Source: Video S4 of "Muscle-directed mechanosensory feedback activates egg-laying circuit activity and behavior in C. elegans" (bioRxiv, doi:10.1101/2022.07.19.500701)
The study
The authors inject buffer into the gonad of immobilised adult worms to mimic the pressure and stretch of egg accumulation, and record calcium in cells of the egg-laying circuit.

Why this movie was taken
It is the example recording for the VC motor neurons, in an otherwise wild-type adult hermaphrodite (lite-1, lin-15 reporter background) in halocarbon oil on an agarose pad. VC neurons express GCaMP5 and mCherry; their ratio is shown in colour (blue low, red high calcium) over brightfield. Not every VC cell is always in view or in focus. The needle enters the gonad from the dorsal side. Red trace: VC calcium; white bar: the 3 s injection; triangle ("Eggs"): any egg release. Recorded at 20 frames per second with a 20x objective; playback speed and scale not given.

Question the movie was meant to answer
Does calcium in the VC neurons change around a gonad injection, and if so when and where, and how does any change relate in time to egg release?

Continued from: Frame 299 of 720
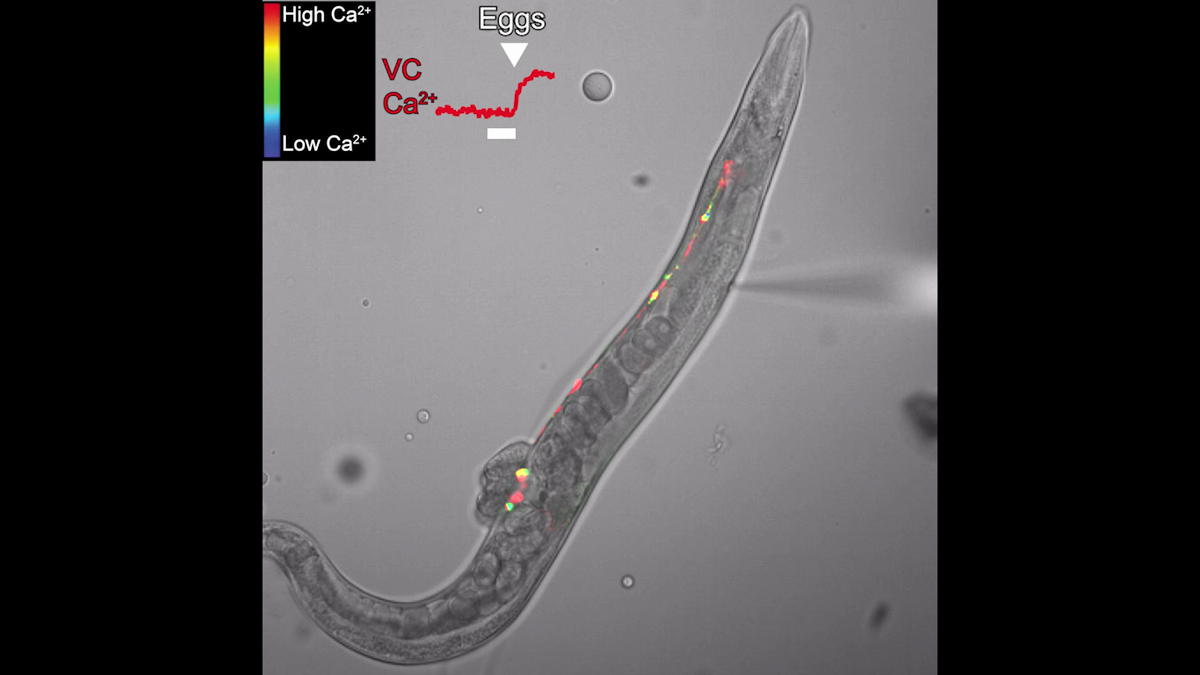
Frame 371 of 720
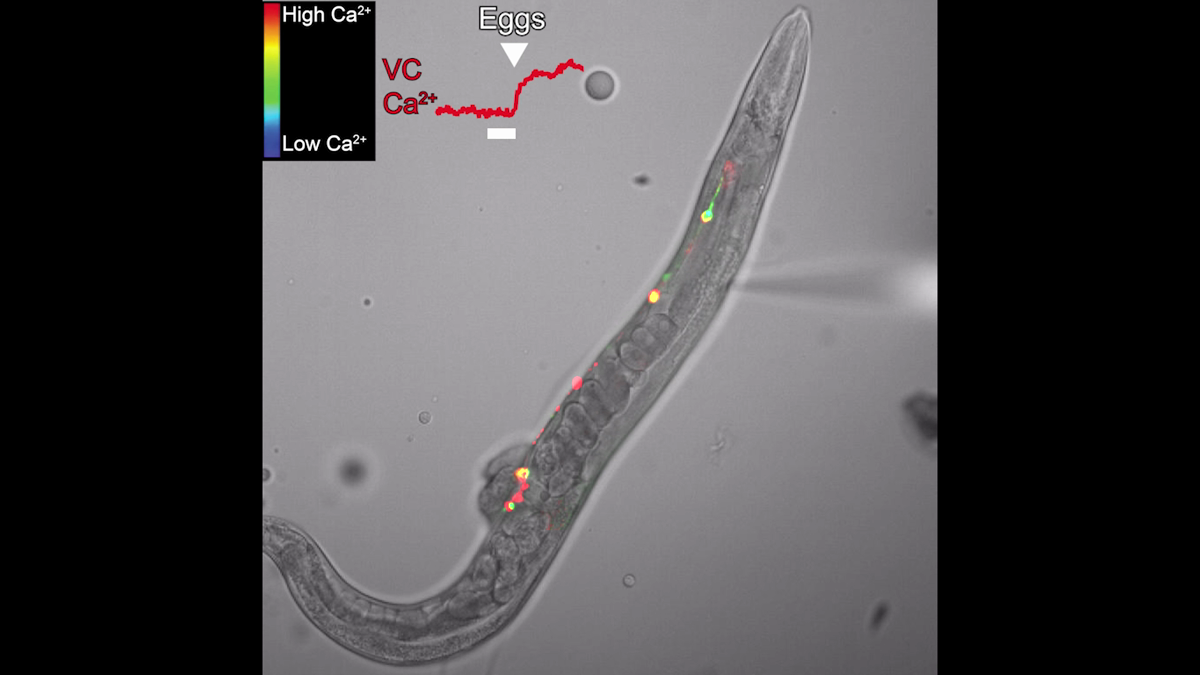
The VC neurons show a second, slower calcium rise with no egg release, so calcium entry can outpace clearance again well after injection and without egg passage. The trace climbs about a third above its earlier plateau, then falls partway back. The small sag I read earlier as clearance gaining on entry was therefore ripple or a brief lull. Residual uterine stretch, vulval muscle contraction or renewed synaptic drive could underlie the rise; slow GCaMP5 decay could not.

The cells beside the vulva carry this rise. The presumed anterior VC4/5 cell body climbs further within intermediate-high, and the posterior one gains ratio, mostly at its rim, before the trace peaks; a bright neighbouring process may add to that rim. The vulval processes and presumed VC3 already sit at the top of the displayed range, so they could not show a further increase. The embryos remain in the uterus and the laid clump only settles, so even this higher VC calcium does not expel more eggs. This fits other work, where activating the VCs directly was not enough to cause egg laying [PMC5142809].

After the peak, the focal plane shifts: the laid clump blurs and the more anterior VC cell bodies become rounder. I would not read their ratio changes there as new activation, and focus may contribute to the final decline.

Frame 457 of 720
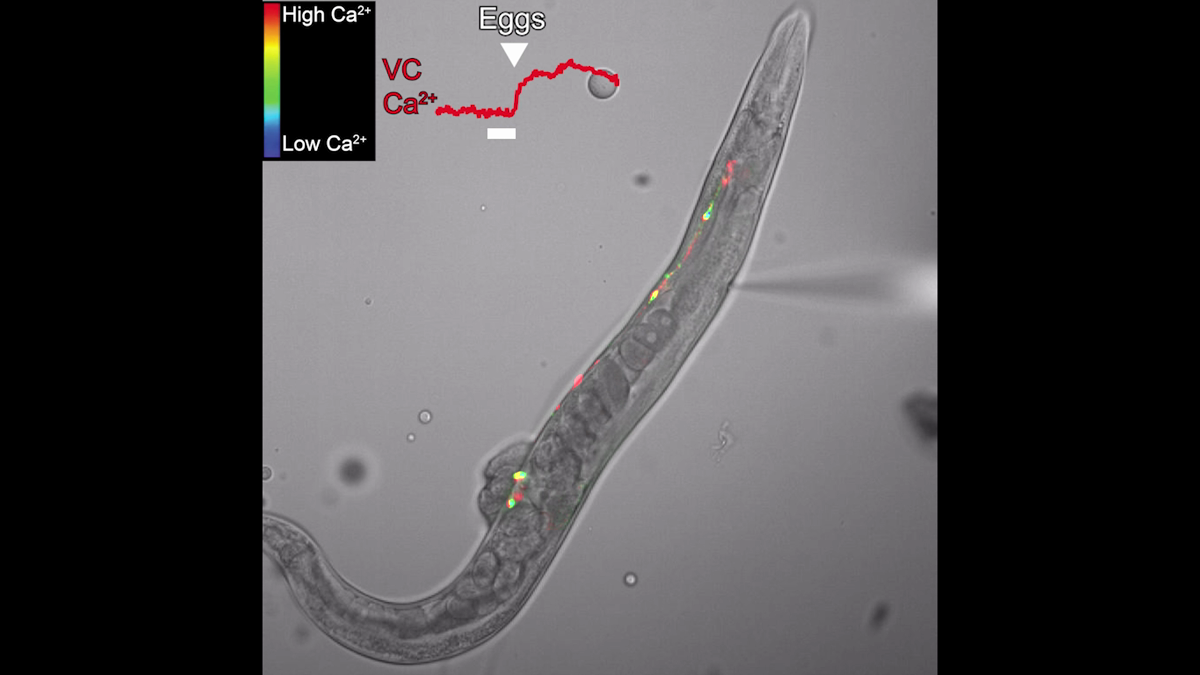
The VC neurons are now recovering slowly: calcium clearance is probably outpacing entry as the drive from the injection wanes. The trace slopes down from its second peak to a little over 60% of its peak rise, well above baseline. The injection bar as a time scale puts this interval at roughly three and a half seconds, slower than GCaMP5 decay alone should produce, so some calcium entry or slow clearance probably persists. This makes the decline that began earlier more credible as a real fall.

The presumed anterior VC4/5 cell body drops from intermediate-high toward intermediate, while the vulval processes shrink in visible area but keep a high ratio. The processes began at the top of the displayed range, so they may be falling too without showing it, and a real difference in timing cannot be claimed. The focal plane also keeps shifting, so the narrowing of VC3 and of the next cell toward the head, and part of the trace's decline, may not be calcium.

No further eggs emerge and many embryos remain in the uterus, so the VCs outlast expulsion by seconds. Slowly relaxing uterine stretch could explain this, though muscle or synaptic drive remains possible.

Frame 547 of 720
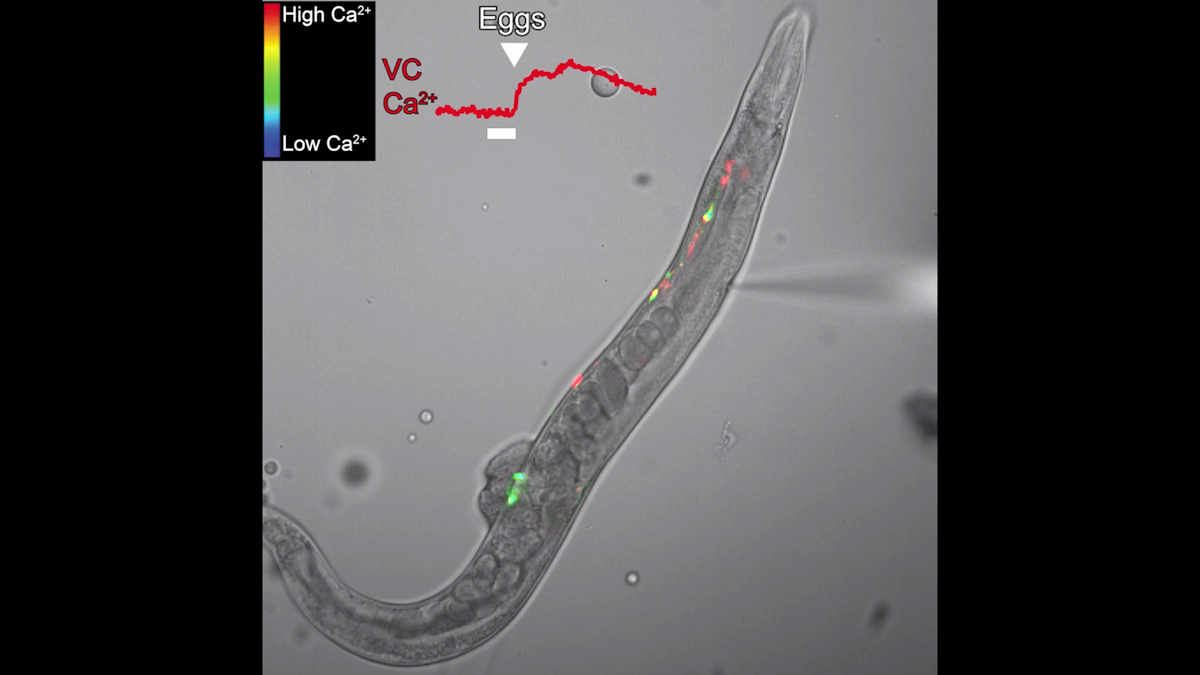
The vulval VC neurons are now clearly recovering. Calcium in the VC4 and VC5 processes drops from near the top of the ratio range to intermediate, mostly in the first half of the interval. The presumed anterior cell body had already begun to fall and now reaches low-intermediate, and the posterior one falls alongside. The processes cross each level later than the anterior body, but they also started higher, above what the display can resolve, so this need not mean slower clearance. Because these structures stay visible while their ratio falls, a focus shift alone is an unlikely explanation.

The trace declines steadily from about 60% to 40% of its peak rise over roughly four seconds, still above baseline. Such a gradual fall fits drive that wanes rather than switches off, perhaps as uterine stretch relaxes or muscle or synaptic input fades.

Presumed VC3 remains close to the top of the range, which could hide a partial fall, and the next cell toward the head slips only slightly, so recovery along the cord lags that at the vulva or is harder to see. The worm releases no more eggs and keeps many embryos, so recovery does not require emptying the uterus.

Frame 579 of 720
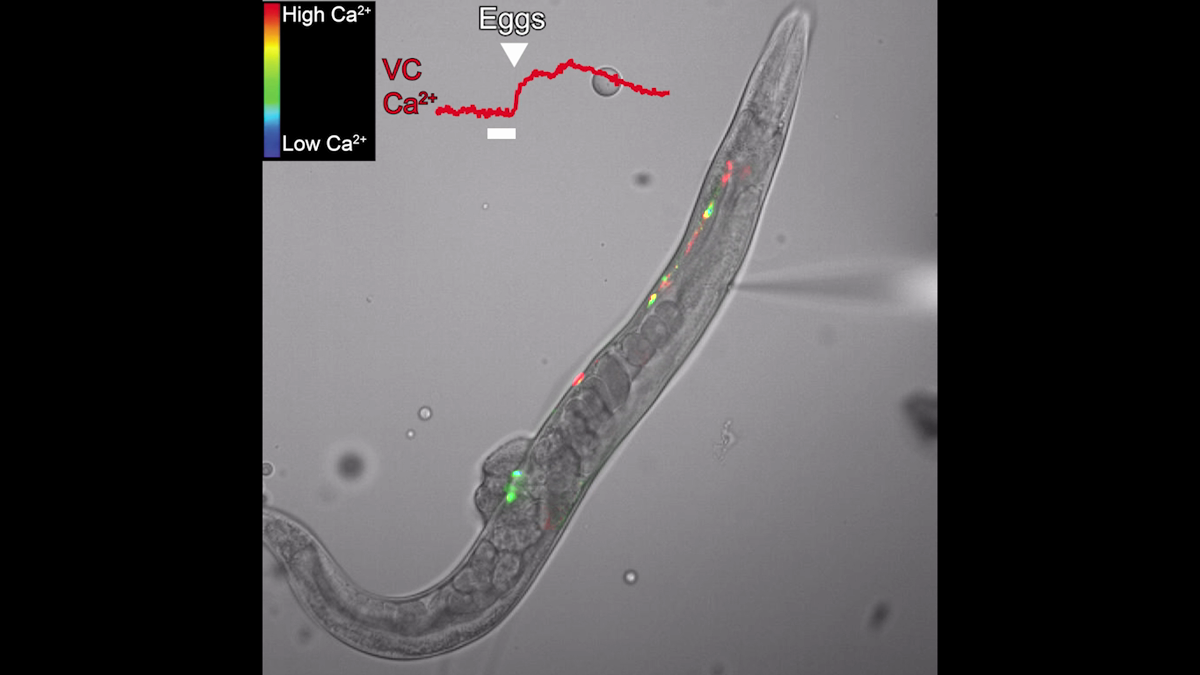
VC recovery slows almost to a halt, leaving the trace well above its pre-injection baseline. Over roughly 1.3 seconds the trace flattens at a little over a third of its peak rise. Continued calcium entry is probably almost balancing clearance, perhaps from residual uterine stretch or weak muscle or synaptic drive; a slow tail of clearance could contribute.

The vulval processes of VC4 and VC5 stay intermediate and the presumed anterior cell body low-intermediate, so neither fires again. Presumed VC3 remains high, keeping recovery uneven along the cord.

Late on, the worm's posterior body shifts and embryos behind the vulva change position or come into clearer view, probably through body muscle activity, with some focus change. The trace shows no matching jump, so this movement does not visibly re-excite the VCs. The faint high-ratio patch dorsal to and behind the vulva, off the cord, comes back into view with this shift. It was present before the injection, when the VCs were quiet, so it is more likely gut signal than VC activity. No further eggs emerge.

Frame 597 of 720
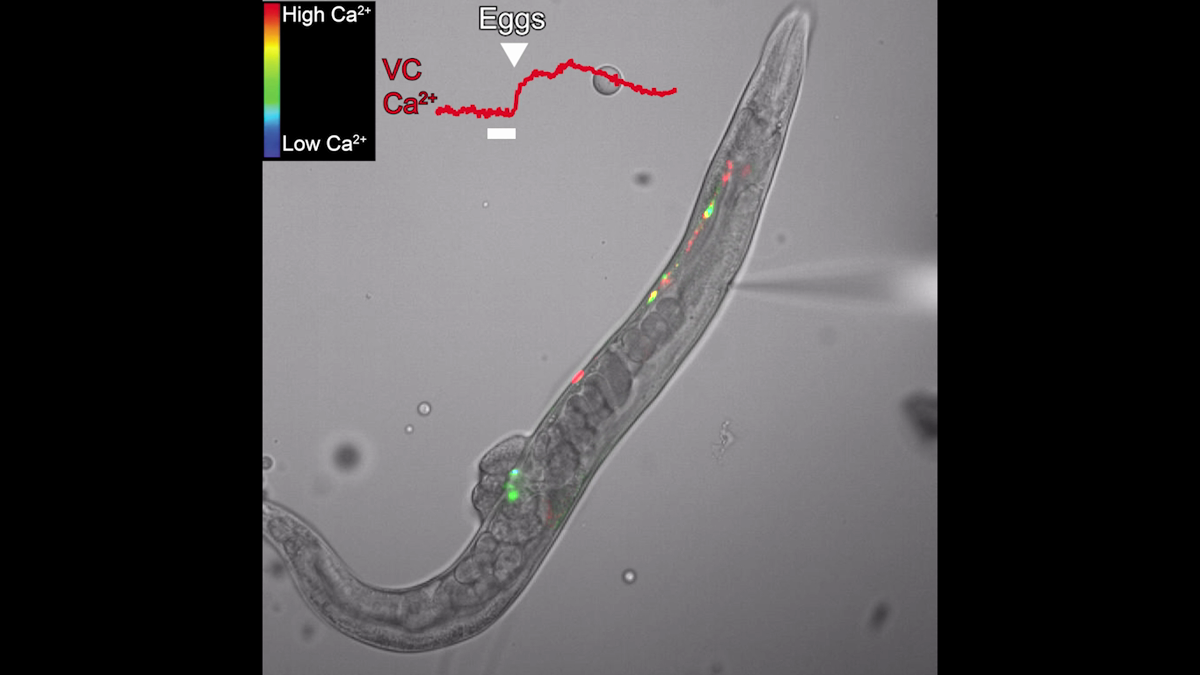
The trace stops falling and edges up slightly, but the vulval VC neurons themselves show no new activity. In a little under a second, the trace rises from a little over a third to just over 40% of its peak rise. That is barely above ripple, so if it is neuronal, calcium entry has at most just overtaken clearance through some residual stretch, muscle or synaptic input.

The vulval processes of VC4 and VC5 stay intermediate and the anterior cell body low to low-intermediate, so no new transient shows there. Presumed VC3 loses its intermediate-ratio core and becomes uniformly high, which could contribute to the upturn, though focus could produce this in so small a cell. The off-cord patch dorsal to the vulva also strengthens as the focus changes, and could lift the trace if the measured region includes it.

The posterior body keeps shifting as embryos behind the vulva come into clearer view. A weak effect of this movement on the VCs is therefore harder to exclude than I suggested earlier. No further eggs emerge.

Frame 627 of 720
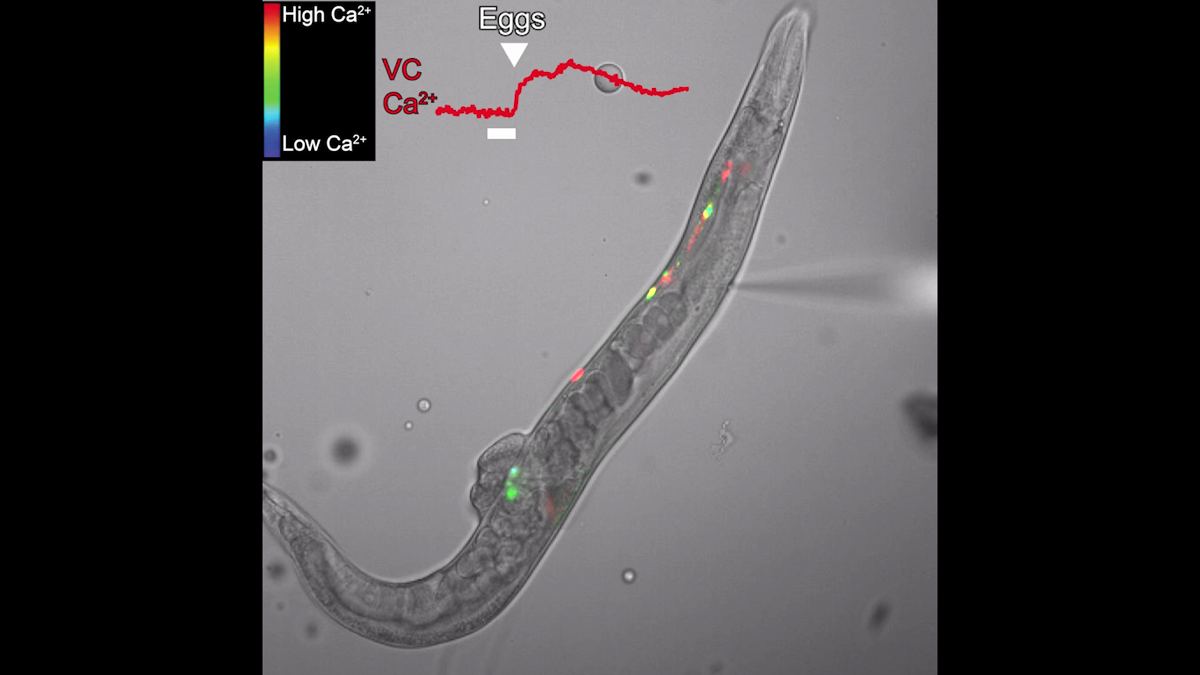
The trace creeps up a little further, but no VC cell shows renewed firing, so I would not read this as a clear second episode of VC activity. Over a little more than a second the trace edges from just above 40% to a little over 45% of its peak rise. The VC4 and VC5 processes stay intermediate and the presumed anterior cell body stays low to low-intermediate, with no upturn in their ratio.

Two other structures do change with the trace. The off-cord patch dorsal to the vulva keeps strengthening as the posterior body moves; when it faded during the injection the trace dipped by only a few percent, so its return could explain much of this small upturn if the measured region includes it. Presumed VC3 keeps its high ratio but its visible area grows, which could be focus or a modest calcium rise beyond the top of the displayed range. Weak calcium entry through residual stretch or muscle or synaptic drive remains possible.

The tail and posterior body shift partway through, probably by body muscle contraction, with no matching step in the trace. No further eggs emerge, so this small signal does not accompany expulsion.

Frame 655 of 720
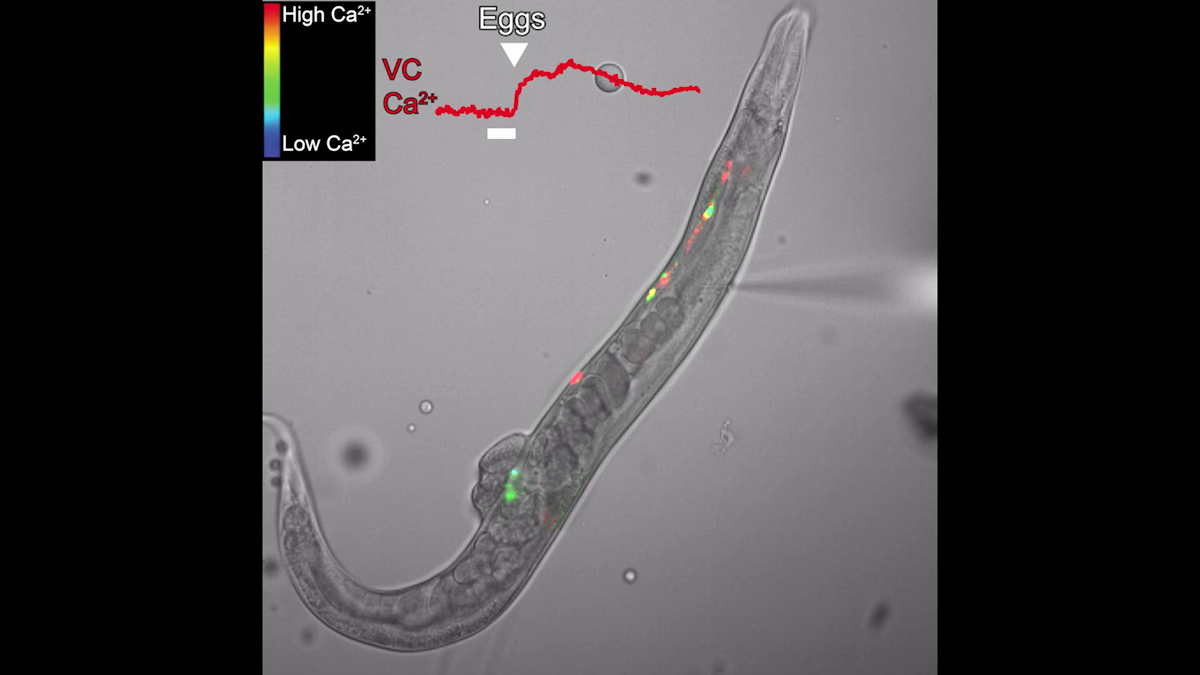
The small upturn in the trace levels off at a little under half of its peak rise, and the vulval VC neurons remain unchanged. Over about 1.2 seconds the trace flattens near 45% and dips by no more than its usual ripple. The vulval processes of VC4 and VC5 stay intermediate, the presumed anterior cell body stays low to low-intermediate, and VC3 remains high, so calcium entry and clearance are probably close to balance.

The tail then swings sharply toward the ventral side in about a third of a second, most simply by contraction of posterior ventral body muscles. Neither the processes nor the trace jumps with it, so even this large bend has no visible immediate effect on the VCs, though a delayed one cannot be judged yet.

The off-cord patch dims and shifts with the bend while the processes hold their ratio, supporting a gut or focus origin. No further eggs emerge, although many embryos remain in the uterus.

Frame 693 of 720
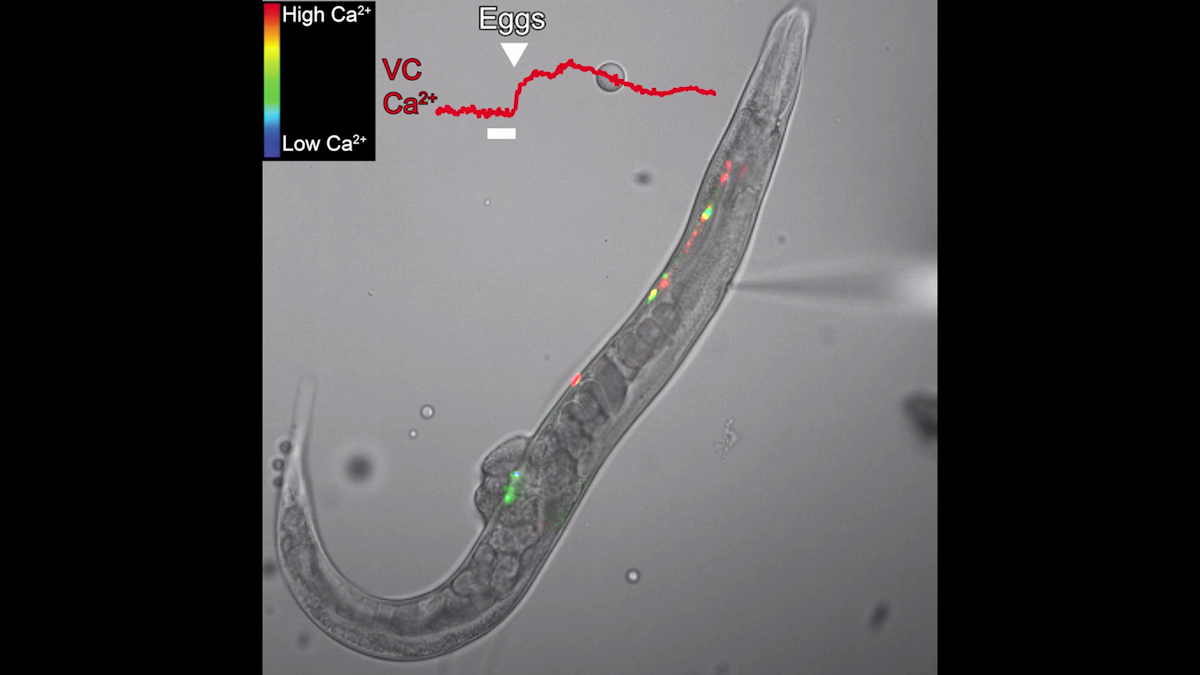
The trace resumes its slow decline and loses the small upturn, without any matching change in the vulval VC neurons. Over about 1.6 seconds it slopes from about 45% of its peak rise to about 37%, close to its earlier low but still above baseline. The dip I read as ripple on a plateau was therefore probably the start of this fall. Calcium clearance may slightly outpace entry as weak residual stretch, muscle or synaptic drive fades.

The VC4 and VC5 processes stay intermediate, the presumed anterior cell body low to low-intermediate, and VC3 high but smaller in view. The off-cord patch fades over the same interval and the focal plane shifts near its end. The upturn and its loss therefore track the patch and focus better than any vulval VC cell, so they may not have been VC calcium.

The tail tip finishes straightening within about half a second and then holds still. The trace falls rather than rises afterward, so the tail movement shows no delayed excitation of the VCs either. No further eggs emerge.

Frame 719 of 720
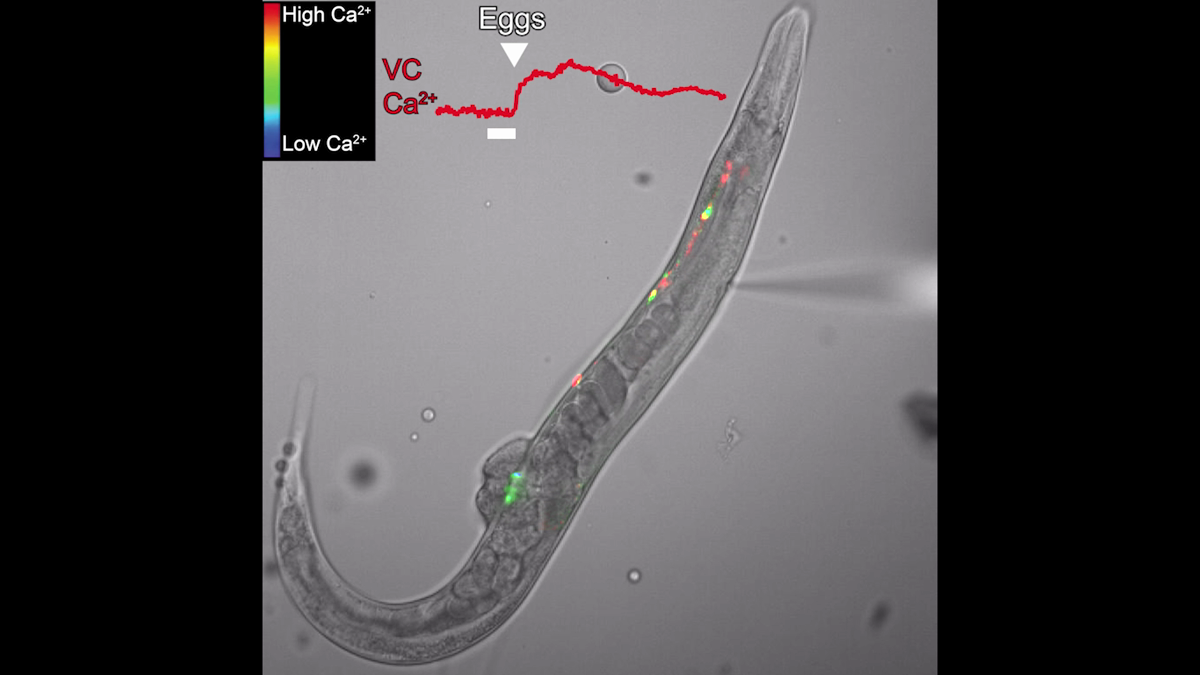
The trace keeps falling slowly but has not returned to rest when the recording ends. Over about one second it drops from about 36% to 30% of its peak rise, just below its earlier low. Calcium clearance therefore probably still outpaces entry, consistent with fading residual drive. The VC4 and VC5 processes remain intermediate and the posterior embryos barely move. Presumed VC3 regains a lower-ratio core within its high-ratio outline. This may be the start of its own recovery showing below the top of the displayed range, but a slight focus change could do the same in so small a cell.

Across this movie, presumed VC3 began to rise during the injection and vulval VC calcium rose at its end, just before the first visible egg; both outlasted egg laying by many seconds while embryos remained in the uterus. Filling can thus engage the VCs before an egg passes, but this recording cannot tell direct stretch from muscle feedback or synaptic drive.

